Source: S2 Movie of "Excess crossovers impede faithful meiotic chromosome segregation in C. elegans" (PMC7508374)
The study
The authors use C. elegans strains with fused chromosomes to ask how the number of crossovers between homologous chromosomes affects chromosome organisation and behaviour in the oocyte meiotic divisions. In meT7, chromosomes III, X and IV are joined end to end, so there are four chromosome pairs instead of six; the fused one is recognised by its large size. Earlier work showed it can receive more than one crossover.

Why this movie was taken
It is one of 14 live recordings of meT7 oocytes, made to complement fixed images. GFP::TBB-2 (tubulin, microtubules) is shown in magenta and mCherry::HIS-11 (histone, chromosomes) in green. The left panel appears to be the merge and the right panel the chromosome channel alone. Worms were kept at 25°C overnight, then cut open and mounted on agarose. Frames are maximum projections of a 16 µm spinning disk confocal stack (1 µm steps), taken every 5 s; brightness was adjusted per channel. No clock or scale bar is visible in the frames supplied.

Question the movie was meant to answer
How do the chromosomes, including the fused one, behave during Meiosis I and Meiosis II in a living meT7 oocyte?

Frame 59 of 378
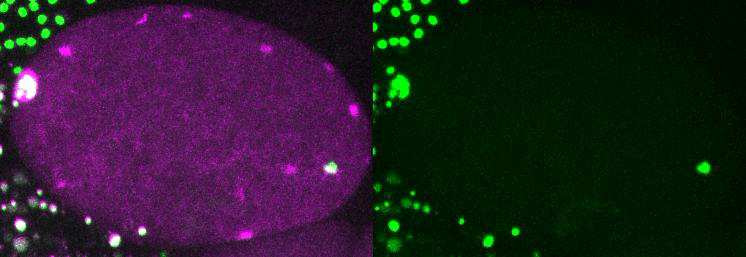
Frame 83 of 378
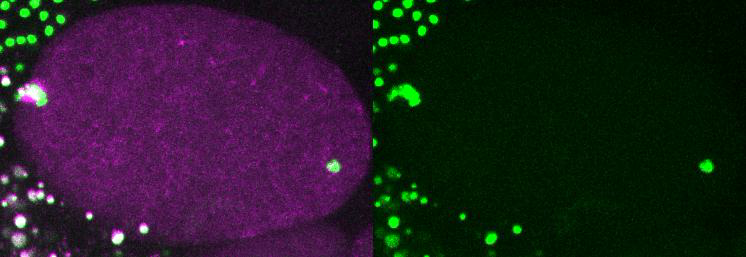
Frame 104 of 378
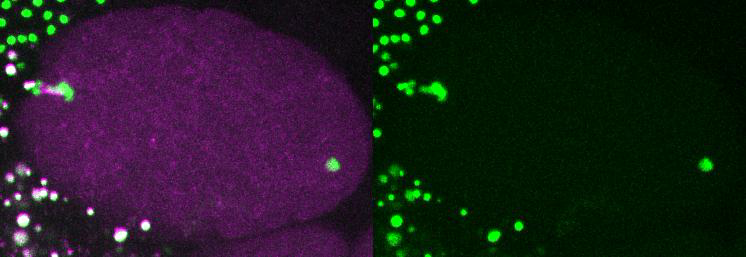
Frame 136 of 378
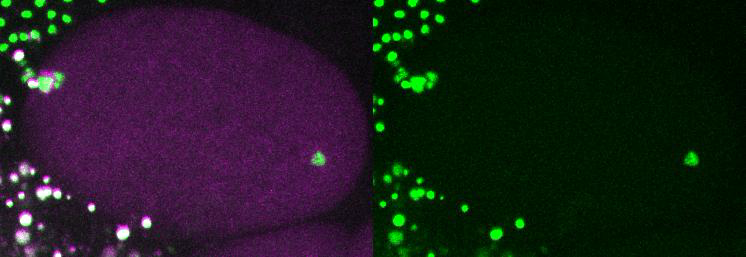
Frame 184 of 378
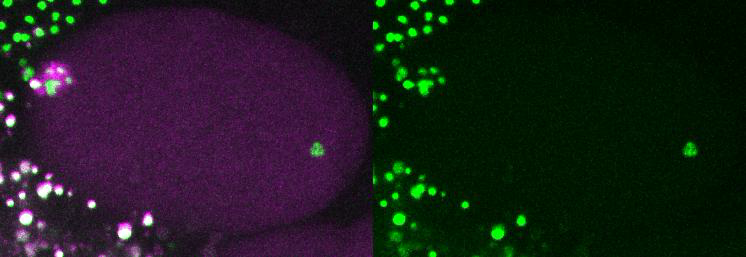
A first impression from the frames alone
Meiosis I parts the chromatin very unequally, with a large mass kept in the oocyte. Seen: two or three small dim histone lumps go outward, while one much larger mass stays inside and later resolves into one large irregular body plus three small ones. Earlier notes put the large body at about twice the three small ones together, and the polar body near the small ones alone; companion meT7 movies were near equal. Established: one III-X-IV homolog holds roughly as much DNA as I, II and V combined. Inference: both fused homologs stayed together, perhaps because several crossovers left no clear short arm to lose cohesin. Clipped brightness, depth and the lack of a chromosome-specific label limit this.

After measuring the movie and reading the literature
Fused chromosome pair stays behind in Meiosis I
In this one worm egg the oversized fused chromosome pair appears not to come apart at the first meiotic division, so the first polar body seems to receive only the three ordinary chromosomes; the authors already report this as the point of the movie.

What could not be tested comes first: no label marks the fused chromosome, the raw stacks are not available, and crossovers, AIR-2 and REC-8 were not imaged. The identity of the retained body rests on size and amount; the cause is untested.

Each oocyte of this strain has a giant fused III-X-IV pair and ordinary pairs I, II and V. Normally one homolog of each goes to the polar body, so the two sets should match.

Here, in one oocyte, they do not. From frame 83 a small dim group moves outward, two or three lumps by frames 104-119, while a much larger mass stays inside. From frame 139 that mass resolves into one large body and small ones, three in most frames. The large body carries 1.85-2.73 times the histone signal of the small ones in 16 of 16 frames, and the polar body about as much as the small ones (small to polar body 0.82-1.29). In the companion meT7 movies S1 and S3, with one large body on each side, the large-to-small ratio was 0.78-1.25 in 8 of 8 frames.

Some measurements are less favourable. The ratio falls from about 2.5 to 1.9 over time. Projected area gives only 1.27-1.76, against 0.69-1.19 in the companions, and overlaps them at a looser threshold. Clipping affects all three movies; under a common cap of 180 the contrast survives at 1.98 against 0.83 and 1.11. A few polar body values exceed the small set, so a modest expelled piece is not excluded.

The best reading is that both fused homologs stayed in the oocyte while I, II and V divided. Why is a separate matter. The paper lists failed cohesion release after AIR-2 mispatterning, unresolved recombination intermediates, and exchanges among three or four chromatids. AIR-2 does phosphorylate REC-8 to promote release in this animal (PMC5827026), but nothing here tests it.

The authors report the event in full. The movie legend says meT7 'failed to segregate in Meiosis I' in 1 of 14 movies, the Results call it 'the fully retained bivalent', and Fig 6A iii, Fig 6B and S1 Table show and count it. The opposite outcome, extrusion into the polar body, is counted in 5 of 13 lem-3(RNAi) oocytes. After frame 245 the retained mass divides with a bridge, as the legend says.

The observation is real and the segregation reading very probably right, but it is what the movie was published to show. This check adds only a rough amount.

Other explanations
1) Most of the pair kept, but a piece of one homolog expelled: about 4%. For: the tail pointing at the polar body at frames 104-119; polar body estimates of about 24,900 at frame 119 (two pieces) and 22,800 at frame 189, above the three small bodies (roughly 16,000-21,000). Against: mean small/polar body is near 1. The scatter (0.82-1.29) cannot exclude a modest piece.
2) One homolog kept and the other hidden by debris or outside the 16 um stack: about 3%. Against: the kept body is about twice one homolog's expected amount.
3) Display scaling, clipping or depth alone: about 1%. Against: the contrast survives a common cap of 180 (1.98 against 0.83 and 1.11). S1 and S3 are clipped too, so clipping does not simply make the result conservative.
Causes left open: retained cohesin after mispatterned AIR-2, unresolved recombination intermediates, exchanges among 3-4 chromatids.

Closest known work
PMC7508374 (source; passages, figures and S1 Table opened): same movie, same event, same conclusion; gives no intensity ratio. PMC5827026 (passages opened): AIR-2 phosphorylates REC-8 to promote cohesion release at anaphase I, and its rec-8 phosphosite-mutant movie is shown with chromatin bridges; same kind of failure proposed, but no fused chromosome and not a test of this oocyte. PMC6007928 (search abstract only): LEM-3 in meiotic recombination repair and segregation. PMC4507009 (search abstract only): live Meiosis I errors in mouse oocytes, mostly after a bivalent splits, a different route. Left as new: only a rough histone ratio.

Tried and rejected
Counting the bright two-coloured lump beside the polar body as oocyte chromatin: rejected, as debris with strong tubulin-channel signal. Frames 83-119 for ratios: rejected, inner mass heavily clipped and small bodies not separate. Frames 205 onward: not used, bodies overlap. Corrected from my first version: the five later frames are now reported, the S1 and S3 ranges widened, and the statements that clipping can only understate the imbalance and that ratios were stable are dropped.

